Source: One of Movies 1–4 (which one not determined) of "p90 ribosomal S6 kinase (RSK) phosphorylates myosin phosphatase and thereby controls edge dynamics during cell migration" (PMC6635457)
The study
The authors ask whether the growth factor-responsive kinases ERK and RSK signal to the myosin phosphatase subunit MYPT1, and whether its Ser-507 site matters for cell edge motion and migration in cultured mammalian cells.

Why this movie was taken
It belongs to a set comparing unstimulated, steady-state edge dynamics of Cos7 cells. All cells co-express the phosphatase catalytic subunit FLAG-PP1C and Emerald-LifeAct, a fluorescent actin marker (grey; brighter where there is more labelled actin). They also receive empty vector (Movie 1), normal HA-MYPT1 (Movie 2), S507A, which cannot be phosphorylated at Ser-507 (Movie 3), or S507D, which mimics phosphorylation there (Movie 4). The condition here is unknown. Single panel, spinning disk confocal, 60× objective. Methods give one image every 5–10 s for 10 min; the exact interval for this 71-frame file is not stated. No clock or scale bar.

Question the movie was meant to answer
How do the cell edge and the actin behind it move over time in this condition?

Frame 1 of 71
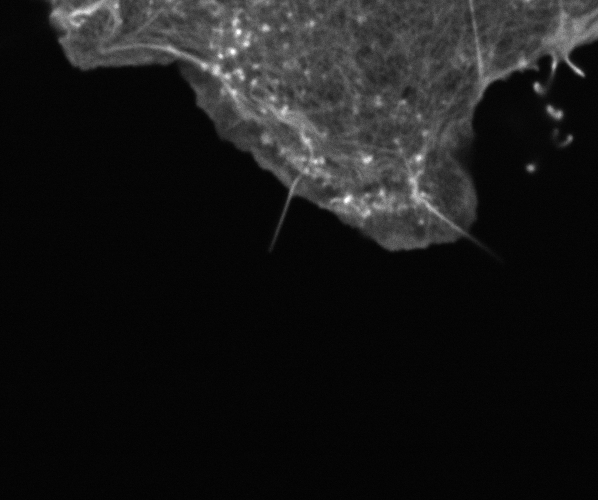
The Cos7 cell edge is a balance between actin that pushes and myosin that pulls. In cells like this, Arp2/3-branched actin polymerises against the membrane to drive a thin lamellipodium outward, while myosin II behind it contracts actin into bundles and arcs and helps draw the network rearward. Myosin phosphatase, PP1C guided by MYPT1, relaxes that pull by dephosphorylating myosin light chain. The experiment asks whether MYPT1 Ser-507, a candidate target of ERK–RSK signalling, changes how the edge behaves. LifeAct reports only actin, so myosin and phosphatase activity must be inferred.

At the start the cell already has distinct edge regions. A thin, weakly labelled actin sheet, probably lamellipodium, fringes the free margin and broadens into a rounded lobe. Behind it lie an actin-rich bundle running roughly parallel to the edge, probably contractile, and many actin puncta, which could be endocytic or vesicle-associated actin, or small ruffles or adhesions. The cell body holds a finer meshwork. Two straight actin spikes cross the margin, either filopodia or retraction fibres. The opposite flank is concave, with short spikes and separate actin-positive remnants beyond it, suggesting earlier withdrawal, though they could belong to a neighbour. One frame cannot show which margins are advancing.

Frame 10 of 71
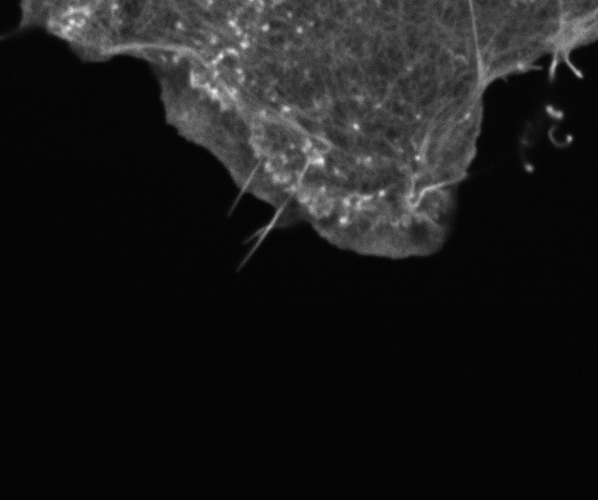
The cell is letting actin assembly win along one margin while its neighbours give ground, so protrusion is local rather than cell-wide. Over roughly a minute, the lateral free margin pushes a widening lamellipodium ahead of a bundle that shifts much less, which fits Arp2/3-driven assembly outrunning rearward flow and retraction there; the visible cell area grows by about a tenth. At the far corner, by contrast, the sheet blurs, probably lifting, and then draws back. The lobe tip first pulls back slightly and partly loses focus, probably lifting as a ruffle, then advances again, while its flank nearest the concave side withdraws. Weaker adhesion or stronger myosin pull could explain these losses.

A new spike emerges from a small nub on the advancing margin and lengthens, as expected of a filopodium with bundled actin growing at its tip. The spike on the lobe swings about its base, so it is not firmly anchored. Both favour filopodia over retraction fibres. Actin puncta now form a scalloped border behind the new sheet, perhaps where lamellipodial actin is ruffling or being remodelled into lamella.

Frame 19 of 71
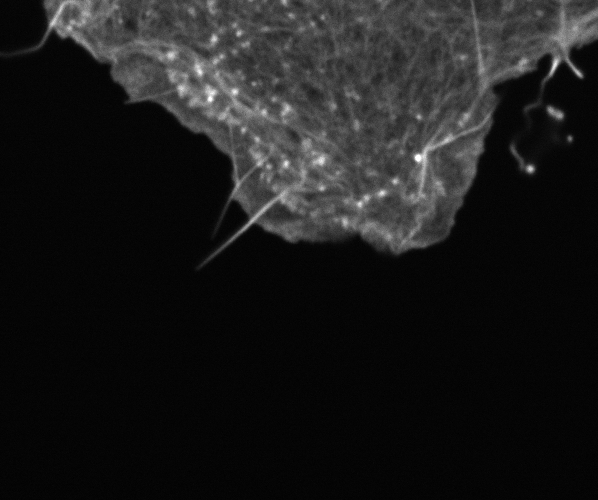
The cell is redistributing its protrusion over roughly 45–90 s, so an edge region's state lasts only about that long. The lateral lamellipodium first falters: its smooth margin becomes scalloped, drawing back between new actin spikes, as if local assembly or membrane support weakened between stiff bundles. Sheet then regrows, filling the notch beside the old edge bundle. The lobe tip advances a little, then withdraws, while new lamellipodium fills in on both sides of it. The flank that was withdrawing has reversed, spreading up to a spike that had poked beyond it.

The new spikes run back into the sheet as actin ribs and sweep sideways. One converges on an older spike, and the long spike's smaller branch merges into it, consistent with filopodia sliding along the edge and zippering together.

The far corner keeps withdrawing from around a long strand that moves into sharp focus, sags and swings. The strand continues into a curved actin bundle inside the corner, so it could be a retraction fibre exposed by the withdrawal or a long filopodium. A slack strand now links the remnants to this cell's spikes, favouring material it left behind, although a strand drifting into focus could also explain it.

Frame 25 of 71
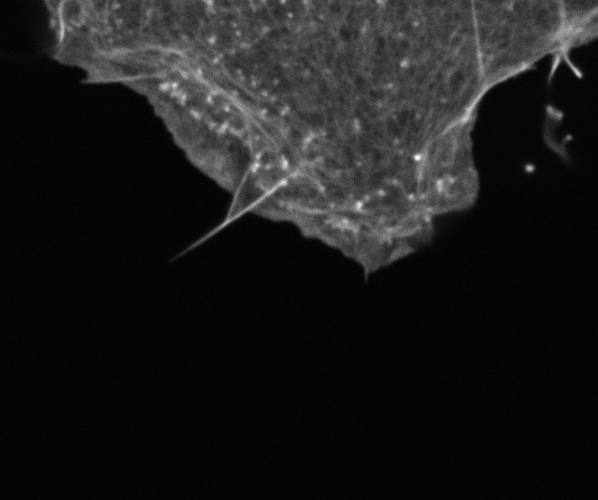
The cell has switched its lateral margin back to protrusion over roughly 30–60 s: lamellipodium fills the notch, smooths the scalloped edge and spreads past the far corner that had been withdrawing. The strand there is overtaken at its base while its outer part fades, probably by lifting off. Behind the new sheet, puncta settle into a row and the edge-parallel bundle sharpens, consistent with lamellipodial actin being compacted into lamella, perhaps by myosin II.

The two long spikes sweep together, cross, and then the shorter appears to end on the longer, again suggesting zippering.

The lobe reorganises unevenly. One corner darkens and blurs, probably lifting from the substrate, then withdraws, leaving a pointed tip that sprouts a short spike. The upper flank is giving ground again, and an actin rib swings into line with the concave margin, suggesting that protrusive bundles can be reused in tension-bearing edge cables. Beyond it, the slack strand disappears and other strands move, while the bright spots of the remnants all keep their places, so they are anchored at several points with loose strands between.

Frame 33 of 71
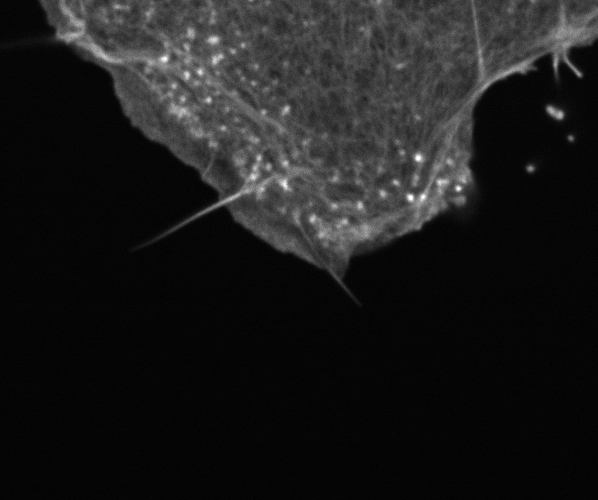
The cell keeps pushing its lateral margin while the far corner, overtaken by sheet earlier, now pulls back. Thin lamellipodium spreads along most of the side, though midway it slips back after an early peak. At the corner the sheet first fills out to the tip of a lateral spike, so the spike comes to lie along the margin. The sheet then blurs, probably lifting, and the spike and the edge bundle draw together into one bright, bent cable on the receding edge. This suggests a protrusive bundle becoming an edge cable, perhaps under myosin pull, though folded sheet could add actin. The row of puncta behind the new sheet breaks up and scatters inward across a softening bundle, so the earlier compaction was temporary.

The forked spikes finish zippering: their junction moves to the margin and then inside it, leaving one swinging filopodium. Its root curves into the edge-parallel bundle, again suggesting protrusive actin feeds the lamella.

The lobe first loses its pointed tip and becomes blunt; then an actin rib beside it sweeps toward the apex and grows out as a long filopodium. The upper flank spreads briefly before withdrawing.

The slack strand briefly returned, swinging between the remnants, so its earlier disappearance was probably movement out of focus.

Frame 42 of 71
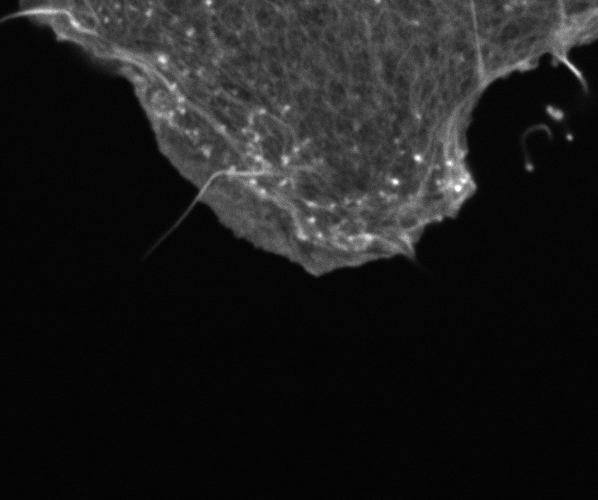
The cell is now losing sheet by peeling it upward, a likely failure of adhesion rather than simple withdrawal. Over roughly 45–90 s, the upper lateral lamellipodium darkens and blurs while its outline draws back only slowly, probably lifting out of focus. The margin then collapses back to the bundle, leaving clustered puncta and finally an actin ring, perhaps a folded ruffle or forming macropinosome. Farther down, the sheet stays in focus and later spreads again. The upper flank makes a faster cycle, swelling into a rounded lamellipodium, blurring and retracting within about 20–50 s, leaving concentrated actin. The far corner then repeats the swelling, blurring and collapse on a similar scale, below a strand that has dropped back into focus.

The swinging filopodium kinks just beyond the margin, and the kink travels steadily inward, at a pace broadly like that of actin texture streaming inward through nearby sheet. This suggests rearward actin flow, perhaps assisted by myosin, is pulling in and bending its shaft while adjacent sheet advances.

The lobe's filopodium dims and blurs, a dark groove marking its line. Lamellipodium broadens the apex, and a spike then shows on its flank along a similar rib, so this may be the same filopodium tilted and swung sideways.

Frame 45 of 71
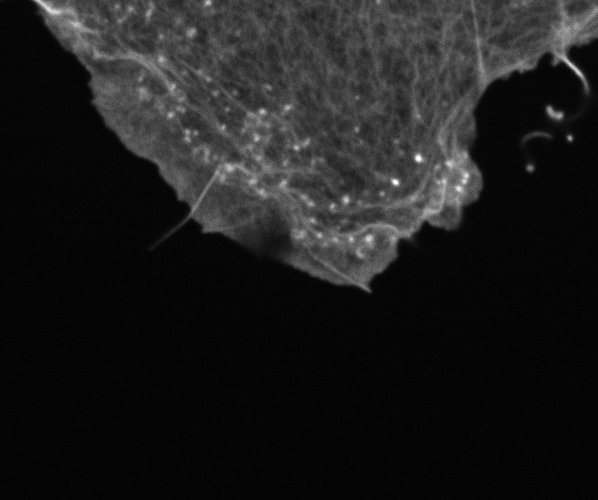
The cell rapidly rebuilds the lateral sheet it had just lost, so peeling left the edge able to protrude again. Over roughly 15–30 s, lamellipodium refills the collapsed stretch and spreads toward the far corner while the bundle behind barely moves, fitting renewed Arp2/3-driven assembly and fresh adhesion. The actin ring there breaks into puncta at once, which favours a dispersing ruffle, though a closed macropinosome can also shed its actin.

The filopodium's kink now moves inward only slightly and sits among puncta at the sheet's inner border. Its inner arm fades, so the bundle is probably being severed or dispersed as rearward flow slows at the lamella. The advancing margin also covers more of its shaft.

Near the apex, a patch of sheet darkens, probably lifting. Beyond it, an actin rib lines up with the pointed tip as the tip shifts toward the upper flank. That flank swells again into two rounded lamellipodia, starting another cycle.

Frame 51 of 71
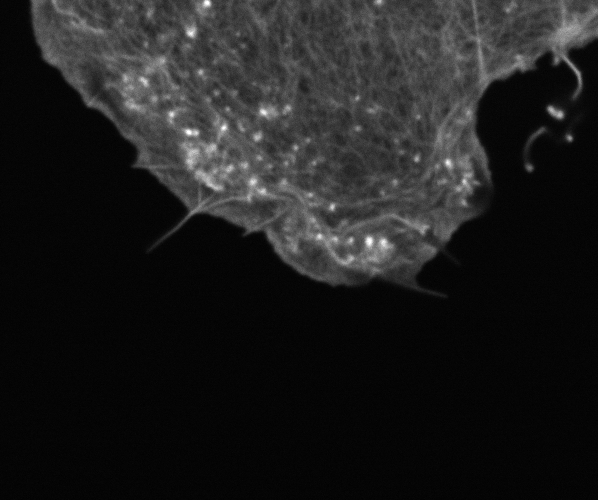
The cell is moving actin from its edge back into its interior while protrusion shifts to new stretches of margin. Over roughly 30–60 s, the darkened sheet beside the apex collapses into a notch, supporting the view that it had lifted. The gap between lobe and upper flank fills instead: the two rounded lamellipodia merge with brief blurring, and new sheet leaves the edge-parallel cable inside the cell. The far corner also spreads past its cable.

The lobe's rib draws inward from the pointed tip and ends among brightening puncta, as rearward flow would do. The tip blurs and blunts, then a new long filopodium emerges on the side facing the flank. Larger puncta clusters gather behind the lateral sheet as the bundle there becomes indistinct, perhaps from ruffles folding back or lamellipodial actin being remodelled.

Several ribs now fan inward from the swinging filopodium's base. At least two of them first lie separately in the sheet on either side and then join at the base, so the fan comes mainly from neighbouring bundles zippering in. The filopodium's old inner arm is still traceable for a time, so its root is reinforced rather than simply severed.

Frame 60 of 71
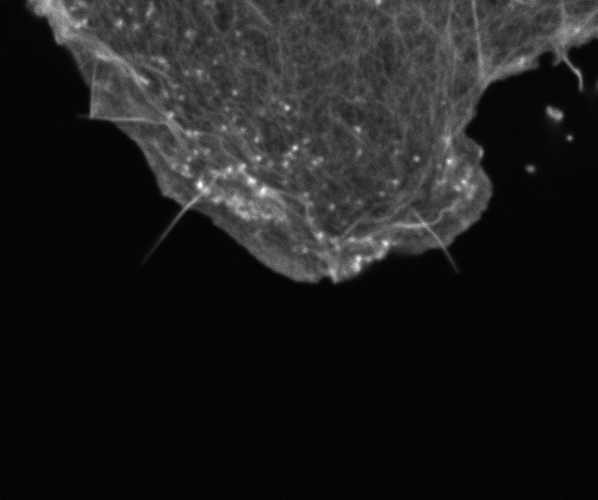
The cell gives up sheet at four places and quickly rebuilds three of them, so edge turnover continues without visibly slowing over roughly 45–90 s, though the cell gains no area overall. The upper lateral sheet goes first, dimming and collapsing onto the bundle before spreading again. The upper flank blurs, collapses onto bright puncta and a taut edge cable, then spreads again as rounded lamellipodium, leaving that cable inside as an arc. The lobe loses its flank-facing half, then its apex blurs, probably lifting, and shrinks to an actin-rich point while fresh sheet broadens beside it. The far corner peels and ends as a bright receding rim, probably folded or compacted actin.

Two lateral spikes slide along the margin toward that corner. One reaches the swinging filopodium and merges at its base; the other lengthens, and the sheet beside it ends in a straight, rib-lined edge, perhaps under tension. The filopodium's fanned root soon reduces to one straight shaft ending among puncta, so its reinforcement was brief. Those puncta briefly form an oval ring, again fitting a collapsing ruffle or macropinosome.

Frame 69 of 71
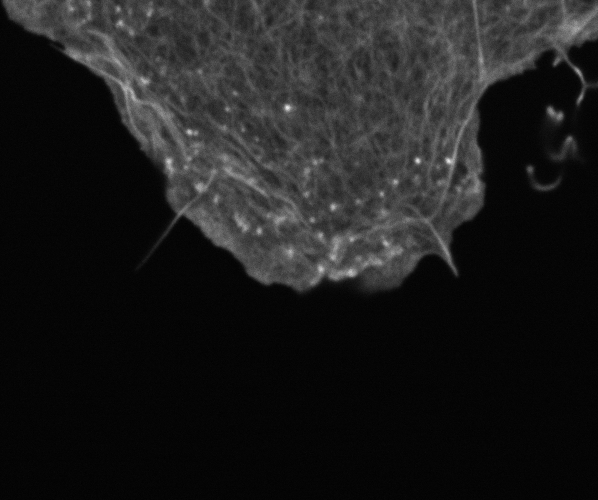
The cell turns protrusive actin into edge cables as sheet is lost around it. Over roughly 45–90 s, the rib-framed sheet near the far corner withdraws, baring two crossed spikes that outlast it. One swings flat against the margin and merges at its root with the edge bundle, while new lamellipodium spreads up behind it and almost closes the gap between spike and cell. This repeats the earlier change at this corner more clearly. In B16F1 melanoma cells, filopodia that move sideways and acquire myosin II merge into actin arcs (PMC2910478); myosin is unlabelled here.

The lateral sheet alternates across the swinging filopodium: it bulges on the corner side while dropping back on the apex side, then the apex side refills and the bulge blurs, peels and collapses onto puncta. Meanwhile the filopodium barely moves. The oval ring disperses quickly, favouring a ruffle.

Sheet briefly fills the space between the lobe's spike and the upper flank, then shrinks. The arc inside straightens into a cable meeting the spike's root, and the spike becomes a corner with concave margins, both suggesting tension, probably from myosin II.

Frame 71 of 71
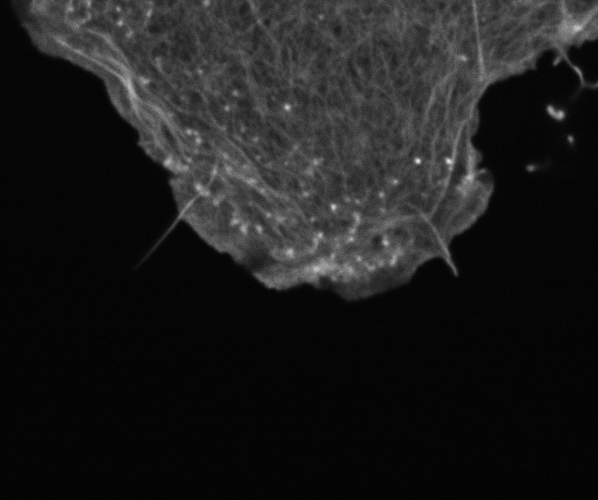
The cell ends the recording still cycling between sheet loss and regrowth, with no drift toward a settled edge. Over roughly 10–20 s, in-focus lamellipodium fills the cleft at the lobe apex and pushes beyond it, while the puncta lining the cleft spread into a broad actin-rich band, probably a ruffle flattening or new branched actin merging with old. Beside it, a lateral patch darkens and blurs as the margin indents, probably lifting.

The far corner completes the capture of its flattened spike: sheet closes the last gap and advances past it, leaving the spike inside the cell as a straight cable running into the edge bundle. Only the outermost part of the corner blurs and slips back. The upper flank also splits its behaviour: sheet bulges outward near the lobe but withdraws just above, leaving an actin cable along the receding margin. The arc at the lobe spike's root dims as sheet partly fills the concavity beside it, so any tension there is probably short-lived.

The remnants' curved strands vanish within one frame while bright spots remain, again fitting movement out of focus. One cell without a comparison cannot identify the MYPT1 condition.

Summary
The Cos7 cell moves its edge by adding actin behind the membrane, probably through Arp2/3, while rearward flow, myosin pull and adhesion loss take sheet back. Over 71 frames (about 6–12 min at the stated intervals), the edge kept cycling and did not settle, yet the visible cell area grew by about 40%. Most of that came in two bursts, frames 1–10 and 42–50, with almost no net change in frames 50–60.

By frame 25 (2–4 min), lamellipodium had filled much of the lateral notch ahead of an edge-parallel bundle, and puncta had lined up behind it. Around frames 34–42 (about 3–7 min), the upper lateral sheet blurred, collapsed to the bundle and left an actin ring; it regrew by frame 45. By frames 51–60 (4–10 min), the flank facing the concave side had merged, collapsed and spread again. By frame 71, new sheet had pushed the lobe apex outward and enclosed a flattened spike near the far corner.

Single advances or withdrawals often took about 20–90 s; protrusion peaks at one place came 8–22 frames apart, typically about 14 (roughly 1–2.5 min). The lateral side and lobe apex gained ground overall, while the far corner cycled without lasting gain and the concave margin ended where it began. Filopodia slid, merged and bent throughout.

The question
The movie partly answers the question. It shows clearly how this cell's edge moves: neighbouring regions protrude and withdraw independently, with net gain along the lateral side and lobe apex (frames 1, 25, 71). Behind the edge, actin alternates between puncta, arcs and bundles. Sheet loss followed by regrowth is clearest in frames 42–45 and 51–60. The filopodium's inward-moving kink (frames 36–42) and actin texture streaming inward through nearby sheet suggest rearward flow.

The movie cannot say whether MYPT1 or Ser-507 sets this behaviour. The condition is unknown and myosin and phosphatase activity are unlabelled. The three companion movies, also without known condition, range from an almost static edge to a visible area that nearly doubles, and this cell lies between them; single cells cannot separate condition from cell-to-cell variation. Without an exact interval and scale, edge speeds cannot be given in physical units.

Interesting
Filopodial bundles may become edge cables. Twice near the far corner, a spike came to lie along the margin and joined the edge bundle (frames 25–33 and 61–71); the second ended inside the cell as new sheet passed it. In B16F1 cells, laterally moving filopodia that gain myosin II become actin arcs (PMC2910478). I am fairly sure of the joining, but not of the contraction. Image fascin with myosin light chain, photoactivate actin in a spike, then cut the cable by laser.

Sheet often dims and blurs before it collapses (frames 32–40, 36–39, 40–42 and 50–53, at four places), so adhesion failure may come before withdrawal. I am fairly sure of the order but less sure of lifting, because thinning also dims sheet. Combine TIRF or interference reflection with paxillin and z-stacks, and test whether blebbistatin delays lifting.

The straight actin cable ending at the concave corner holds its position throughout. Sheet briefly spreads past the corner (about frames 17–23), but the margin then returns to the same line, beside a flank that cycles quickly. A stable adhesion under tension may limit protrusion locally. I am sure of the return, but the cause is a guess. Label vinculin, sever the cable, and look for recoil and new lamellipodium.

